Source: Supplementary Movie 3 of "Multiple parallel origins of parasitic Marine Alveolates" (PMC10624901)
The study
Marine Alveolates (MALVs) are dinoflagellate relatives known mostly from environmental ribosomal RNA sequences and thought to be parasites. The authors collect infected host cells and free-living relatives, image them, and sequence single-cell transcriptomes to place them in the tree and examine how parasitism and plastids evolved.

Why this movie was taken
It documents the living form of one infected cell before it was lysed for sequencing. The host is a dinoflagellate, Warnowia sp., carrying a MALV-I parasite that the authors call Ichthyodinida sp. 2. It came from a near-shore plankton tow (20 µm mesh) at Piscadera Bay, Curaçao, in February 2023, and was picked by micropipette and washed in filtered water. Single panel, transmitted light microscopy in colour; no fluorescent marker, so colours are those of the unstained cell and the optics. A faint label is at lower left. No clock or scale bar is visible in the frames supplied; real-time interval is not stated.

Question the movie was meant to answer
What do the live host cell and the parasite inside it look like, and what surface or internal features of the parasite can be made out?

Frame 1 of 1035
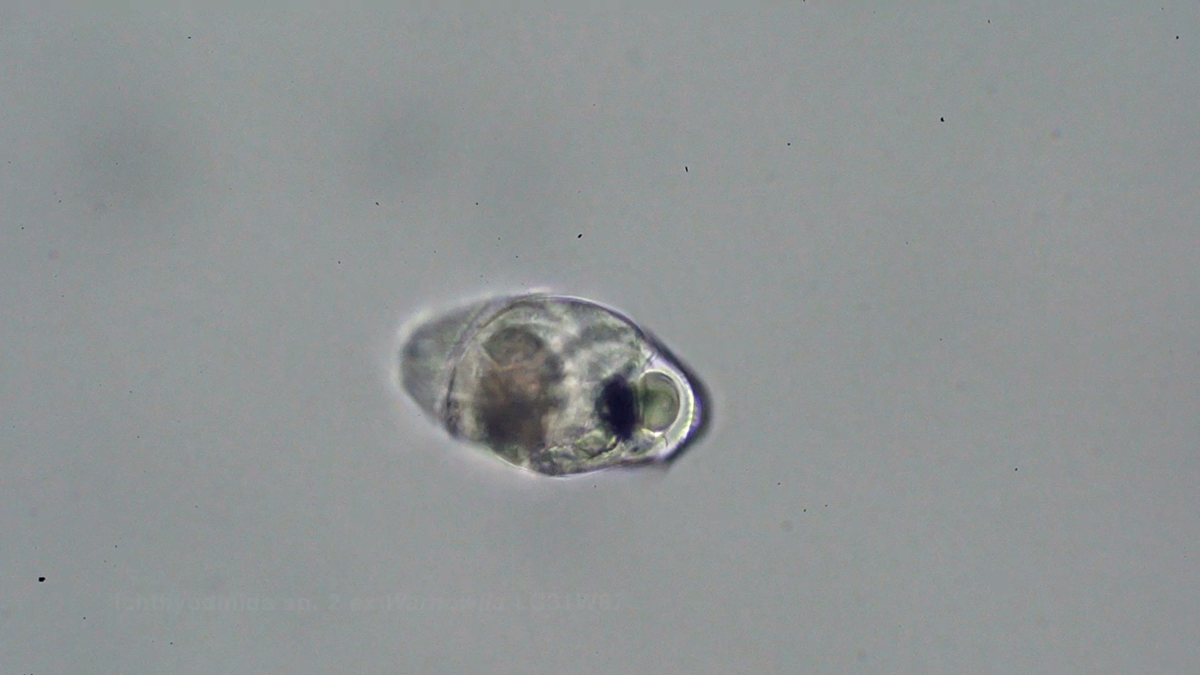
This is a warnowiid dinoflagellate, a single-celled, wall-less plankton predator, carrying an intracellular relative that lives at its expense. Warnowiids normally swim with two flagella, one lying in a girdle groove that winds around the cell, and carry an eye-like ocelloid. Other work shows that its retinal body derives from a plastid and its cornea-like layer from mitochondria, and that it probably helps sense light direction or prey.

The host still looks structurally whole: its surface is smooth and continuous, and the ocelloid keeps its arrangement, with a clear, refractile lens set against the dense pigment of the retinal body. A curved furrow toward the opposite end is probably part of the girdle.

Between furrow and ocelloid lies a large, brownish, granular mass with a rounded upper lobe. This is the best candidate for the MALV-I parasite, though the host nucleus or a food vacuole could account for some of it. In related parasites, a feeding stage enlarges inside the host before dividing into dispersal spores; no separate spores are evident here. The recording should show whether this body has its own boundary, surface pattern or movement. One still frame cannot establish whether the host is swimming.

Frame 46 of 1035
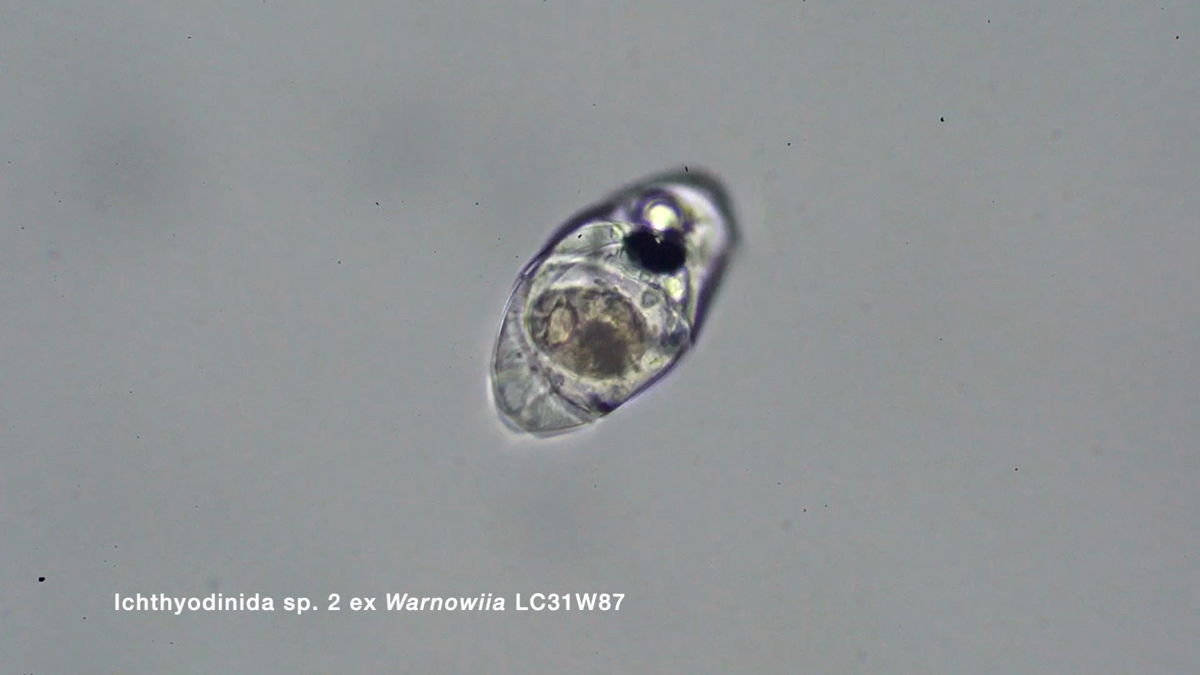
The host is already swimming as it turns, swinging its ocelloid-bearing end through roughly 60° while advancing about a third of its body length. A blurred particle nearby stays put, so the observer is not moving the field and flow is a poor explanation; flagellar beating is the likely motor. Fine, regular striations appear briefly along the clear margin ahead of the lens, where a transverse flagellum could lie in the girdle. The outline stays smooth and the lens remains seated on the pigmented retinal body, so the cell's organisation persists through the turn. The lens brightens as focus and viewing angle change, which need not mean any change in the ocelloid itself.

The same shift makes the brown body legible: it has a distinct rounded margin, coarse granules, a dense central region and a clear-looking zone around it. The "upper lobe" noted earlier now looks like a rounded compartment inside this body. A discrete boundary strengthens the case for an enclosed parasite, and the compartment might be its nucleus or a vacuole, but a food vacuole holding prey could look similar. The body turns with the host, showing no clear movement of its own or division into spores.

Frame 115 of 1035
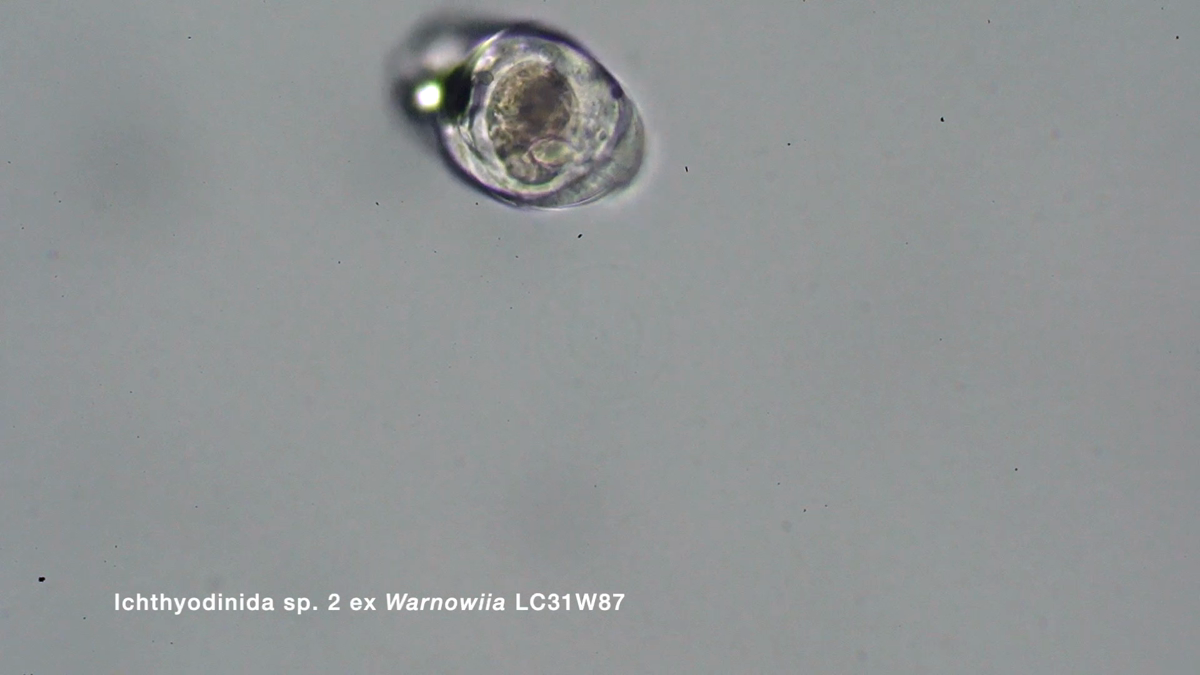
The host swims on, advancing about 0.6 body length with its ocelloid end leading, and nearly half of that comes in one lunge. Within about ten frames it darts forward by more than a quarter of its length and slows again over the next few, while the nearby particle does not move. A burst of flagellar thrust is the likely cause. During the lunge it pitches the ocelloid end out of the focal plane, and over the whole stretch it swings that end through roughly 100°. The shorter outline is foreshortening, not contraction. Furrows at the rear now wrap around the cell as curved bands, which fits a winding girdle and perhaps its sulcus.

Before and after the lunge the presumed parasite is sharp: a smooth-edged ovoid, rounder when seen end-on, with a dense granular part and a paler end holding a bright refractile inclusion and rounded compartments. That pale end keeps its place relative to the ocelloid as the host turns, so the body is probably held in place rather than tumbling freely. Small rounded inclusions, perhaps reserves or vacuoles, lie in the surrounding cytoplasm. No separate spores are visible.

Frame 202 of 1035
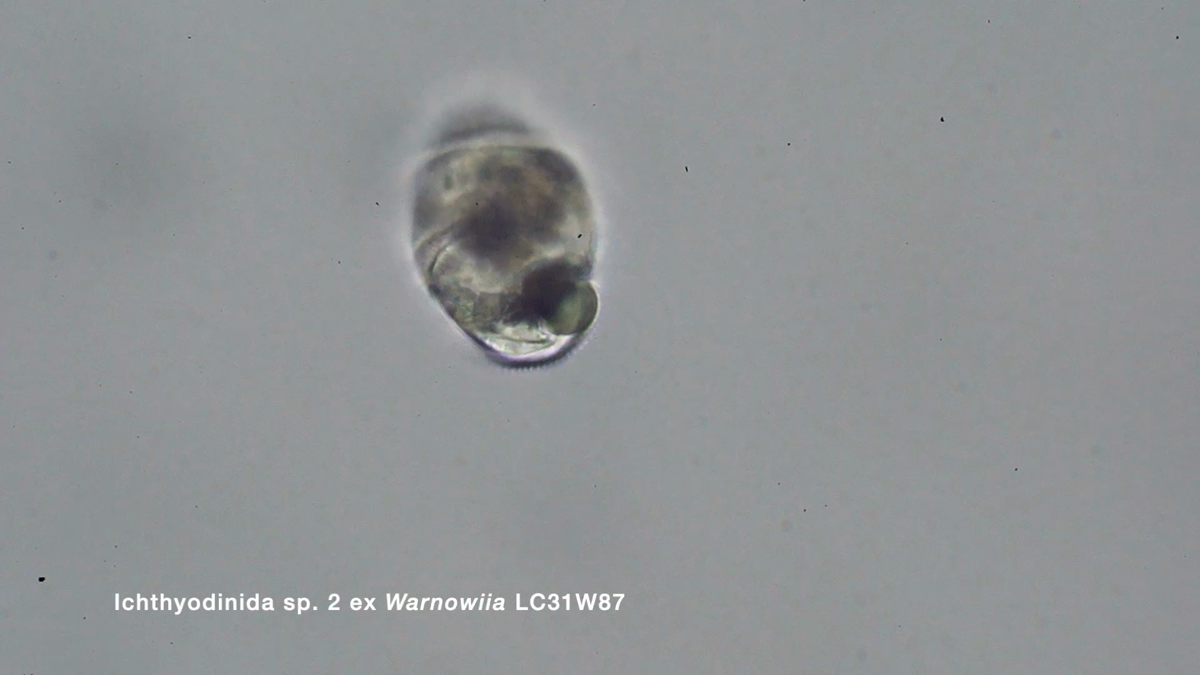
The host keeps swimming and steering, and its motor can now be seen beating. It pitches its ocelloid end back into focus, mostly early on, then swings it steadily through roughly 125° while following a curved path of about 0.4 body length; the nearby particle hardly moves. The margin at the ocelloid end carries fine, evenly spaced scallops. Judged against the lens and furrows, which stay fixed in the cell, the scallops shift along the margin by an apparent two-fifths to half of their spacing every second frame. Fixed surface ridges could not do this, so they are waves running along a transverse flagellum, probably in the girdle. The waves pass too quickly to tell their direction or true beat rate.

The lens stands out as a smooth dome seated in dark pigment. Its earlier glare has gone without any loss of shape, which fits a refractile body that concentrated light toward another focal plane. Furrows cross the host's flank, and a deep groove sets off the opposite end.

The parasite's margin and pale compartments are blurred because focus has shifted toward the host surface. Its dense, brownish centre stays behind the ocelloid, with no sign of division or escape.

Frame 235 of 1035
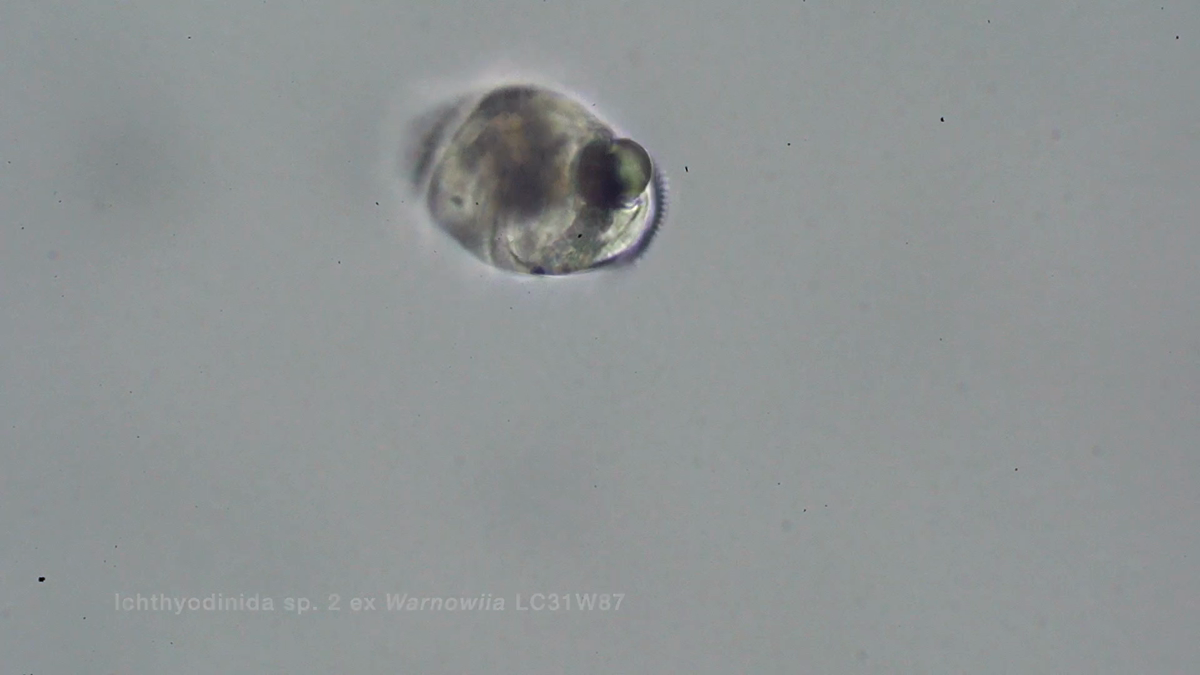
The host turns steadily through roughly 55° and still makes headway, ocelloid end first. It seems to slide sideways, but the nearby particle shifts too during the second half, so the observer or the water is moving the field there. Relative to that particle the host advances about 0.15 body length toward its ocelloid end. This stretch is therefore slow forward swimming combined with steering.

The fine scalloped row stays on the same arc beside the lens as the cell turns, and part of it stands slightly off the clear margin. Its scallops keep stepping along the margin relative to the lens, so the transverse flagellum is still beating. An off-axis push from it, perhaps with the unseen longitudinal flagellum, would produce the turn.

A slight roll brings the ocelloid into fuller profile, with its lens bulging from a rounded pigment cup. The presumed parasite's dense centre and brownish lobes turn with the host, as does a small dark inclusion toward the rear. The contents therefore rotate together, with no visible streaming, independent parasite movement or separation into spores.

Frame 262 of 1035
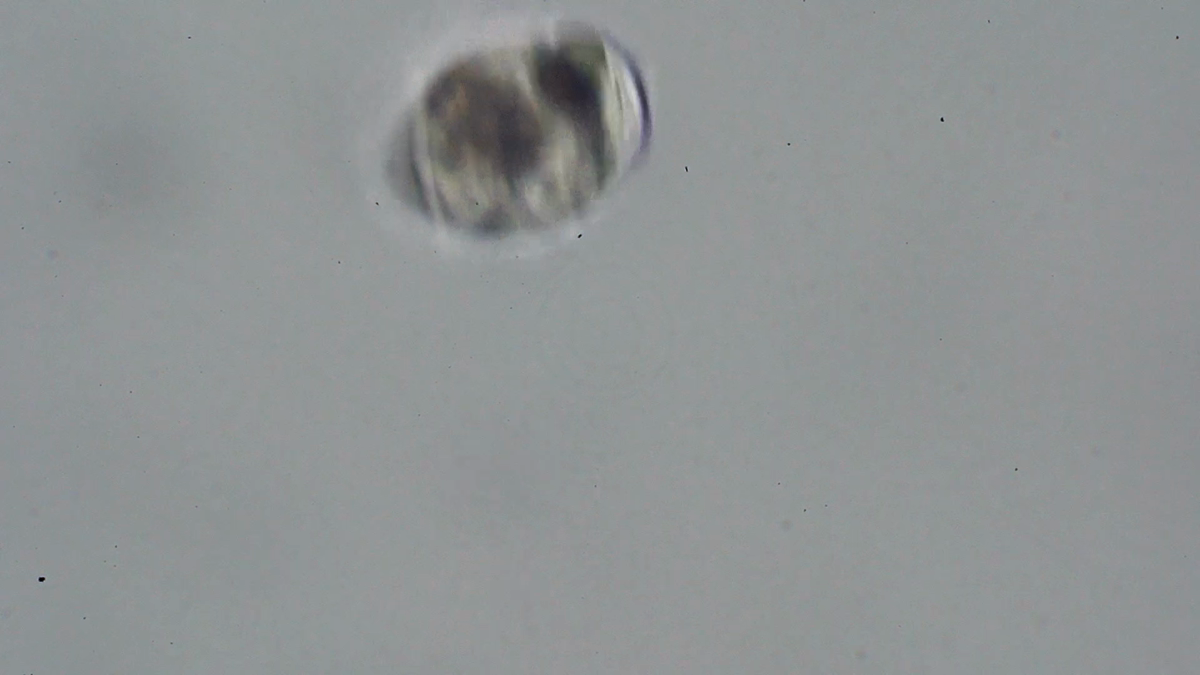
The host goes on with the same slow turn, swinging another 30° or so. It slides sideways by about a fifth of its body length, but the nearby particle creeps in much the same direction, so only about a tenth of a body length is the cell's own movement. The scalloped row keeps its even spacing along the ocelloid-end margin, and its waves still step along relative to the lens and furrows by an apparent third to half of their spacing every second frame. The transverse flagellum is thus beating while the cell steers.

The movement then changes abruptly: the cell reverses its sideways slide and smears along one direction. The particle starts to shift the same way by the same amount, so the observer is re-centring the cell and the host has not darted. The blurred ocelloid and streaked flank are therefore not evidence of damage or rearrangement.

Before the smear, the presumed parasite's dense centre, the ocelloid and the small rear inclusion hold their relative positions, so the contents still turn as one, with no sign of spores or parasite escape.

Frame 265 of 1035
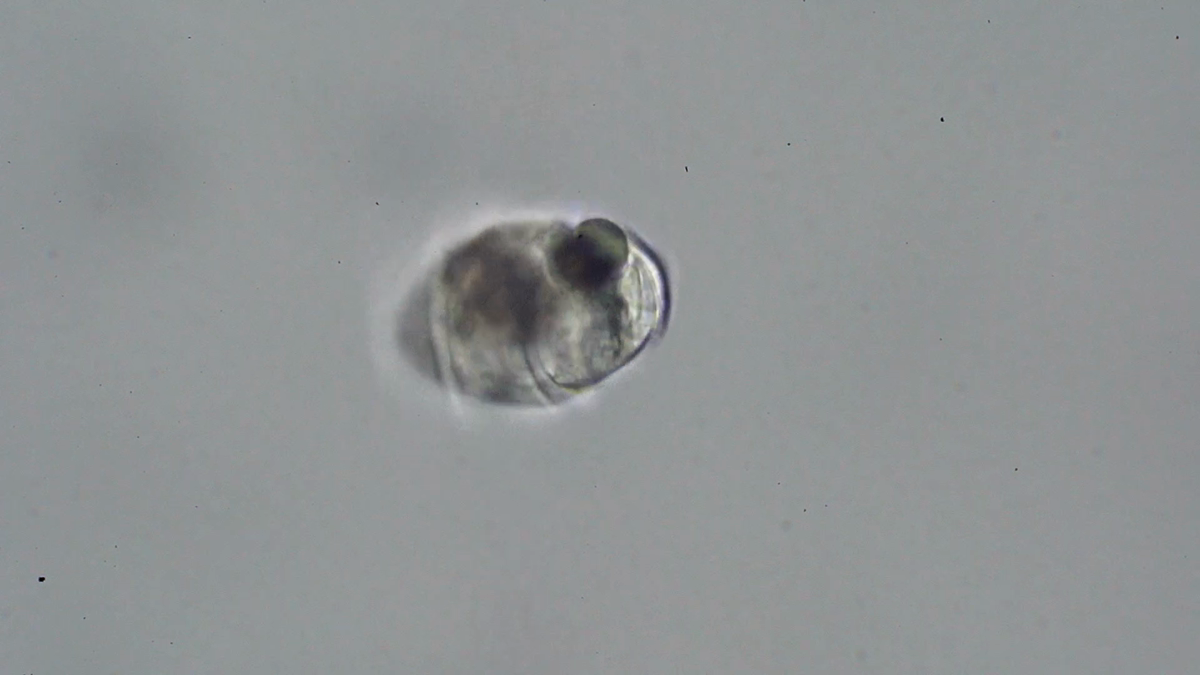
The host keeps its organisation and nearly the same heading while the observer carries it sideways across the field. The shift is broadside and fast but sharp to view at the end, and the nearby particle travels with the cell, so this is re-centring rather than a flagellar dart.

The smear clears at once, confirming that the ocelloid was not distorted. Its lens bulges from the flank as a smooth dome on the dark retinal pigment, with a trail of dark granules beside it that may be scattered pigment. Paired curved furrows sweep around the ocelloid-bearing half, as a winding girdle would, and another groove sets off the paler rear end.

The presumed parasite remains a dense, brown-flecked mass behind the ocelloid. Its margin is too soft here to separate it from host cytoplasm, and it shows no movement of its own or spore formation.

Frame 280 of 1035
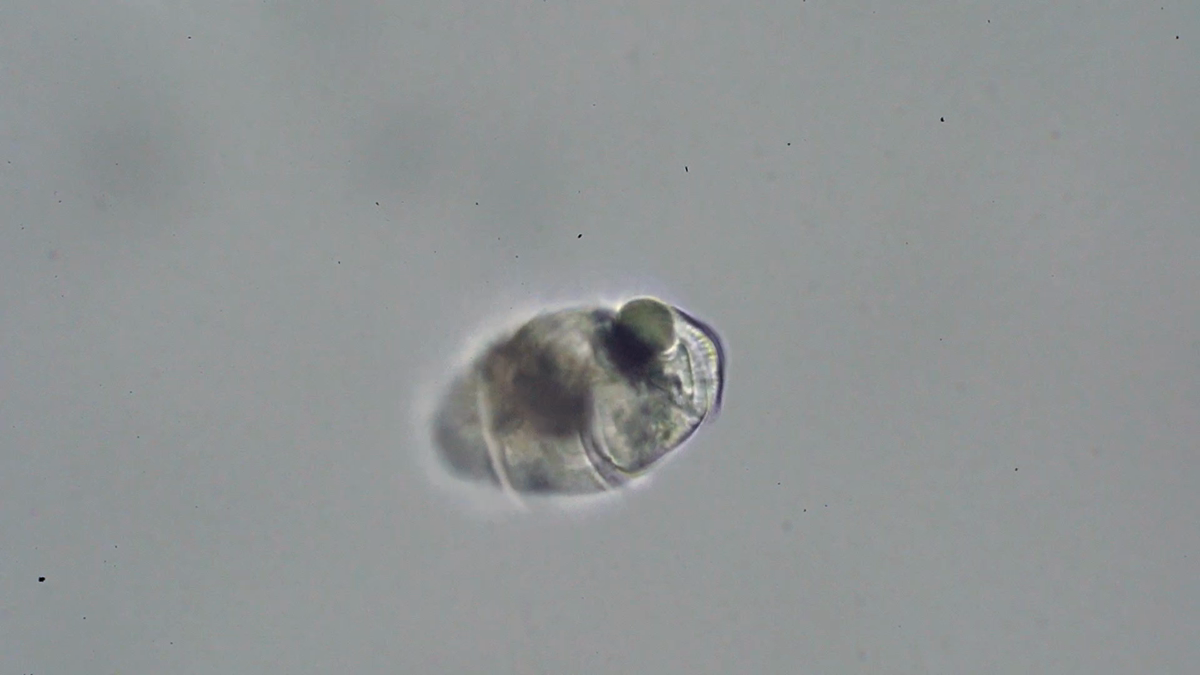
The host keeps nearly the same heading while the observer moves it sideways in two quick steps, one at the start and one at the end, with near-stillness between. During the second step another suspended particle shifts along with the cell, so these steps are not swimming.

A small roll or refocus, mostly early on, brings the ocelloid into clearer profile: its rounded lens protrudes from the flank, with dark pigment at its base. The scalloped row then sharpens inside a clear band along the ocelloid-end margin. This is where the transverse flagellum was seen beating shortly before, and the band is probably the girdle that holds it. Toward the rear, a pale line along the groove slightly overshoots the outline and could be a groove lip or part of a flagellum.

The presumed parasite stays behind the ocelloid as a brown, mottled mass. Its edge toward the girdle furrow is better defined, but nothing shows independent movement or spore formation.

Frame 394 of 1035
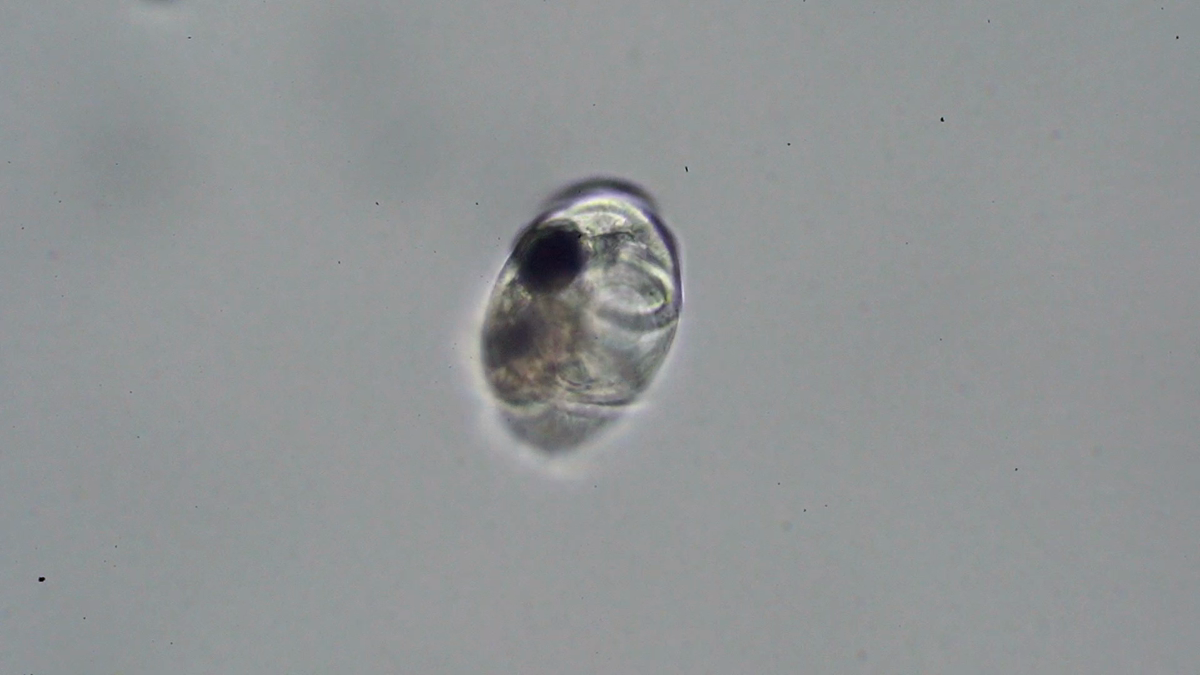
Once the last of the field shift ends, the host swims under its own power: it rolls about its long axis, swings the leading end through about 50° and covers about a third of a body length while a blurred particle nearby stays put. The roll turns the ocelloid's lens away. The lens first stands out as a clear dome. Partway through it holds a small bright spot against the pigment, as expected if it gathers light. Later only the rounded, dark retinal body faces us, so the lens is hidden by viewpoint rather than lost.

The fine scallops now project beyond the ocelloid-end margin as a fringe before blurring again, as a transverse flagellum would when it stands clear of the girdle.

A brief deeper focus gives another clear look at the presumed parasite: a rounded, brown, granular body with a crisp edge and small lobes. It lies beside a paler, rounded region bordered by curved bands, which could be a host compartment or furrows seen through the cell. The brown body fits an enclosed feeding stage, though prey in a food vacuole remains possible. Its changing outline follows focus and roll, with no clear independent movement or spores.

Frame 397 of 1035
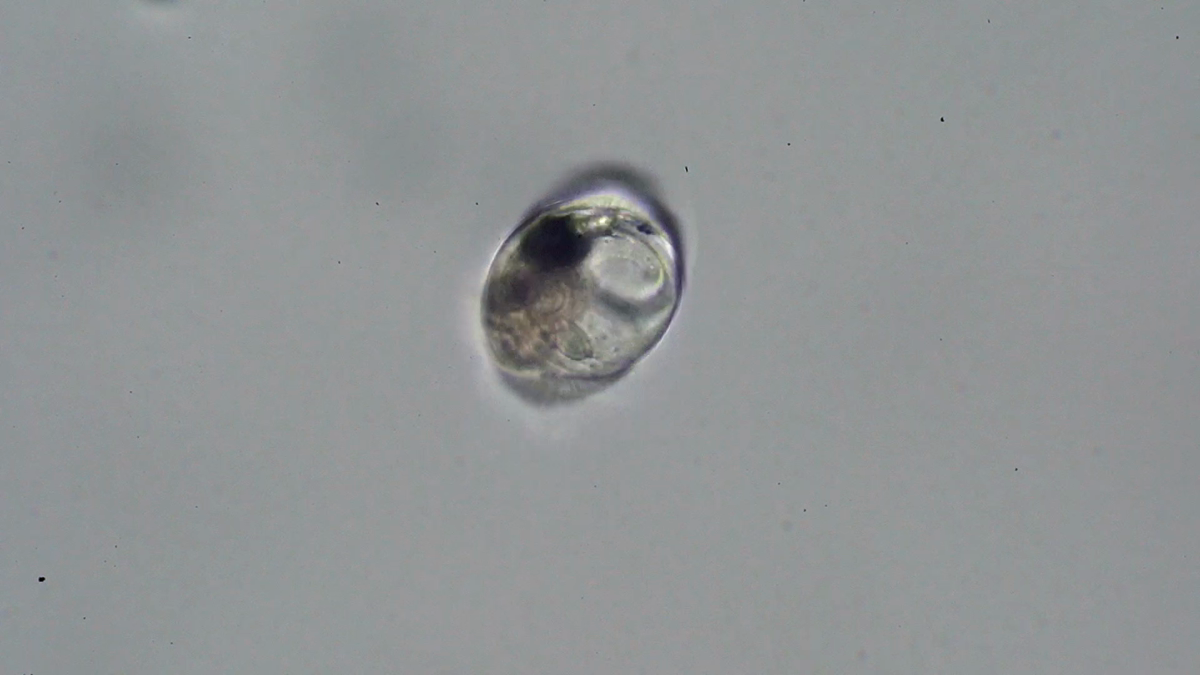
The host suddenly lunges and pitches along its long axis, so we begin to look along the cell rather than at its side. After hardly moving, it shifts by about a tenth of its length in these few frames while a nearby particle stays still, which points to a burst of flagellar thrust. Its projected length falls by roughly a tenth with no widening, while the leading end blurs into a dark cap and the rear lobe tucks beneath the body. That favours a tilt over contraction.

The large, clear, rounded body beside the retinal pigment stands out better at this angle, with an oval outline inside it and a thick curved border toward the rear. I treated the brown mass as the leading parasite candidate, but this pale body is a possible rival. The host nucleus is at least as likely, since in Warnowia it usually lies in the middle or upper half of the cell [PMC2694157]; a vacuole or a furrow seen through the cell could also give this outline.

The brown mass shows coarse granules and faint curved layering, with a small oval inclusion along its edge, perhaps food or reserve material. These features emerge as the view tilts, so they need not be newly formed, and no spores are visible.

